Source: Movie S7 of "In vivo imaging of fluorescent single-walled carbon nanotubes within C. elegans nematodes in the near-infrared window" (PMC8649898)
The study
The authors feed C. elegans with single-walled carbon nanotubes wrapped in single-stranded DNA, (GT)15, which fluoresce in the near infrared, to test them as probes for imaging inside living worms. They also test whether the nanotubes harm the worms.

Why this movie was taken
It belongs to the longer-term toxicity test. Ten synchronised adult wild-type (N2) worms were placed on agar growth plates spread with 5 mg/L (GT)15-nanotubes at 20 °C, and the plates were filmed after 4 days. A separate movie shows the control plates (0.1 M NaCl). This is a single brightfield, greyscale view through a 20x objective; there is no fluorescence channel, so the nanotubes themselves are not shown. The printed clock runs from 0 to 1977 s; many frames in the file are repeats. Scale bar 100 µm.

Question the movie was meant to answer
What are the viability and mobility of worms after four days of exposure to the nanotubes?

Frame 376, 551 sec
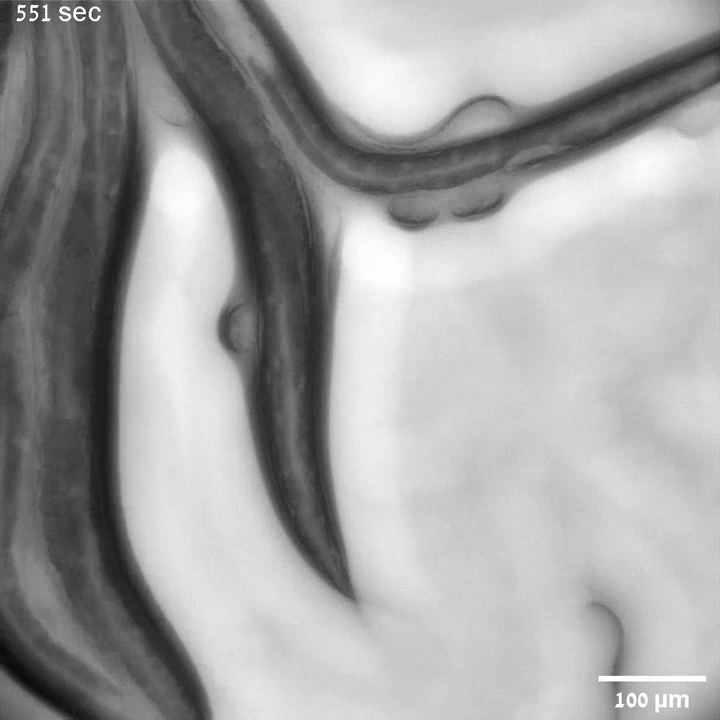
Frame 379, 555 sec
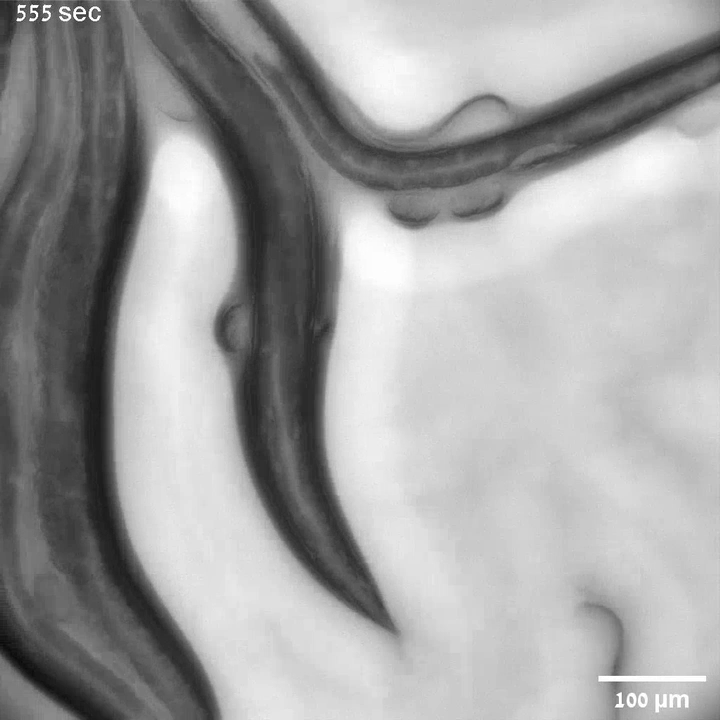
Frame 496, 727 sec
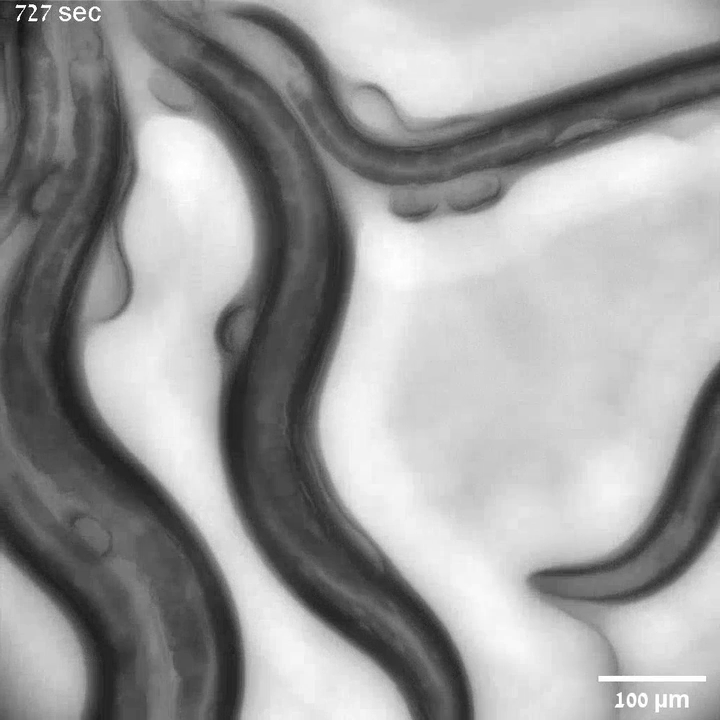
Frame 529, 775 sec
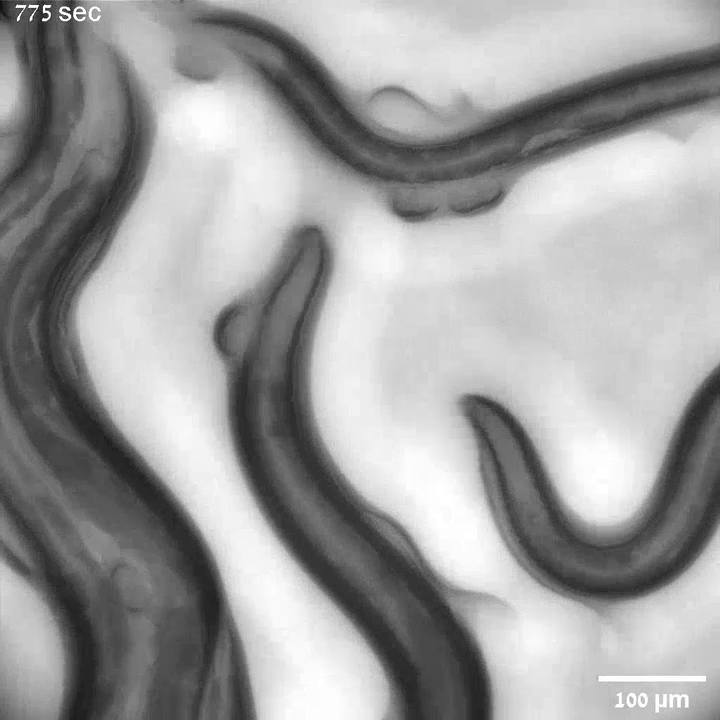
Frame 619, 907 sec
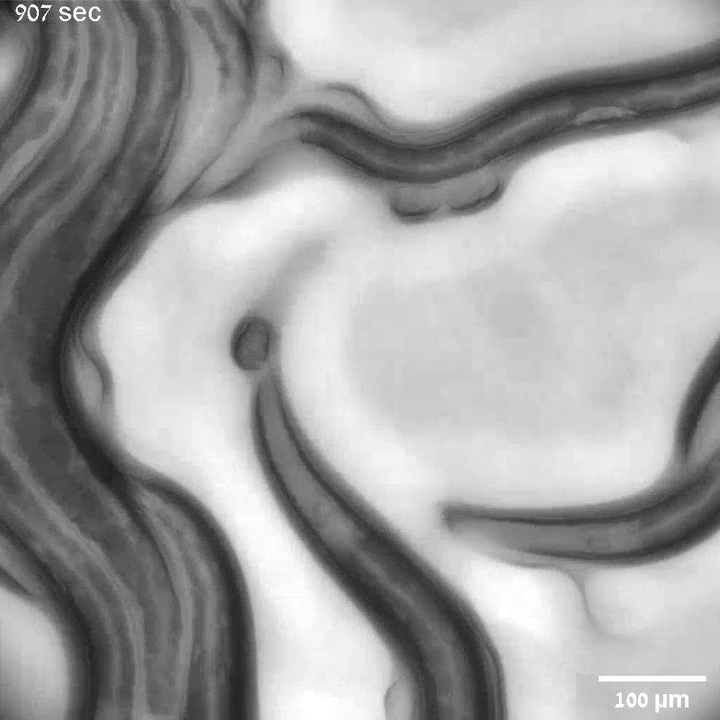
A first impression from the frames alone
Unusually long, slow reversals, some near a body length. Seen: the central worm backs tail-first for about 100 s until its head enters the field, with no forward step in the sampled frames. The thinner worm later backs out over a minute or more. The lower adult makes two long runs read as reversals from its pale front and tapered tail. Established: spontaneous reversals of wild-type worms on food usually last seconds and cover a fraction of the body. The notes treated these as ordinary dwelling, but their duration does not fit that well. Inference: backward (AVA/A-type) drive may be slow to end, neighbours sharing the water film may tow or block forward movement, or these may be old founders. A nanotube effect is possible but untested. Sampling of about 4 s could hide brief forward steps.

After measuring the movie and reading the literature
Worm's slow reversal may be a mislabelled clock
A worm really does back up by about two-thirds of its length, but it is extraordinarily slow only if the printed clock is right, and the motion between images suggests, without proving it, that the clock runs too long.

Two limits come first. The acquisition timestamps are not available, and no physiological clock was measured, so true elapsed time is untested. The question is whether an adult in the nanotube plate really backs up for about 100 s.

The backward movement is real in 2 of the 3 worms named. In the central worm, the lower end is a sharp tail cone and the upper end a blunt head with a pale pharynx. Eggs on the agar do not move, so the stage is still. Patch matching shows near rest until frame 466, then backing over 22 image intervals with one pause, ending by 532-535. The total is about 600 um, near 0.65 of an estimated 900 um body. By the printed clock that is 96 s at about 6 um/s. The lower adult also reverses, by eye. The thinner worm is doubtful: its visible end looks like a tail, so it may be crawling forward.

The slowness rests wholly on the printed clock. S5 to S8 share the same 0-1977 s label, whereas S4 is labelled 0.24 s per image. If both were right, S7 would be sampled 18 times more sparsely. Yet successive images are equally alike in S4 and S7 (0.946), and similar in S5 (0.956). S8 (0.886) and S6 (0.77, moving stage) are less alike. None of the four falls to S4's value 18 images apart (0.387). With S4's interval the event becomes about 5 s at about 110 um/s, like published touch-evoked reversals (4.9 s, 0.104 mm/s).

Several results go against this. Only one milliseconds-labelled movie was compared. Its worm moves slowly in the tracked stretch, roughly 12 um/s by its own clock, not far from 6 um/s. Density and age differ among movies. Published spontaneous reversals last about 1 s, so 5 s would still be long unless evoked by touch, which was not tested. I therefore put a wrong clock at about 60% and true slow creeping at about 25%; a dwelling sub-state rich in long reversals is known.

Nothing points to the nanotubes: the one 4-day NaCl control contains a back-up of about 400 um in six images (by eye). Of four other movies opened, only this one shows a clear long back-up; S5 is halting, S4 shows none in the stretch tracked and S6 is untestable. Towing is unlikely for the visible body.

The paper reports only similar mobility and, in what I read, no frame interval for these movies. The unusual duration is more likely than not a labelling artefact.

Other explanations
1. The clock is right and the worm is dwelling on food, creeping backwards for about 96 s at 6 um/s (about 25%). For: S4's tracked worm is comparably slow by a milliseconds clock; a dwelling sub-state rich in long reversals exists (PMC7347390). Against: 0 of 4 seconds-labelled movies show the image change expected of sampling 18 times sparser than S4. Untested: timestamps, defecation clock.

2. Several short reversals fused by sparse sampling (about 8%; only if the clock is right). For: the pause at 508-511 and uneven steps. Against: no forward step beyond a few px in 22 intervals. Cannot be tested at 4.4 s.

3. Towing or blocking by neighbours or the water film (about 4%). For: the head lies in a cluster and the tail leaves the view. Against: the visible body has gaps to the left worm and slides along its own bends while eggs beside it stay still. The off-screen part is untested.

4. Nanotube effect (about 3%). Against: 1 of 1 NaCl 4-day control movies contains a back-up of about 400 um (by eye). One movie per condition and mixed ages cannot exclude a modest difference.

5. Head-tail error or stage drift: excluded for the central worm and, by eye, for the lower adult; possible for the thinner worm.

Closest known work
Nearest: PMC12507281 (opened), wild-type reversals on food, spontaneous about 1 s at 0.09 mm/s, touch-evoked 4.9 s at 0.104 mm/s. Same distance (about 0.5 mm) and, if each image is 0.24 s, similar duration and speed; very different if the printed clock is true. What is left as new: only the roughly 96 s duration, which depends on the unverified clock.

PMC7347390 (opened): long tracking on food; short (<4 s) and long (>4 s) reversals, and a dwelling sub-state (Dwell7) with many long reversals. Same kind of behaviour; the passages read give no reversals near 100 s.

PMC6522220 (opened): reversal rate and speed depend on neighbour density, more in npr-1 than N2; concerns rate, not reversal length.

Abstract only: PMC5965667 (FLP-18 sets reversal length through AVA); PMC5780044 (A-type motor neurons drive backward movement); PMC8834598 (carboxylated nanotubes impair locomotion; different coating).

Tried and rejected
Straightened-body correlation locked onto shading after frame 469 and was replaced by patch matching. S6 retreats at 862-901 were rejected because the background shifts 29-40 px. S5 at 208-286, on a still stage, is halting with forward steps; tracked sum only about 125 um and noisy. S8 patch tracking was too noisy for a total, so its 400 um is by eye; it moves forward again at about 391-400. Automated larva tracking failed, merging with adults or finding no object. The S4 stretch 622-703 gave about 35 px of net motion before going the other way, so it is not a matching long reversal, and its slowness weakens S4 as a clock yardstick. S1-S3 were not opened.

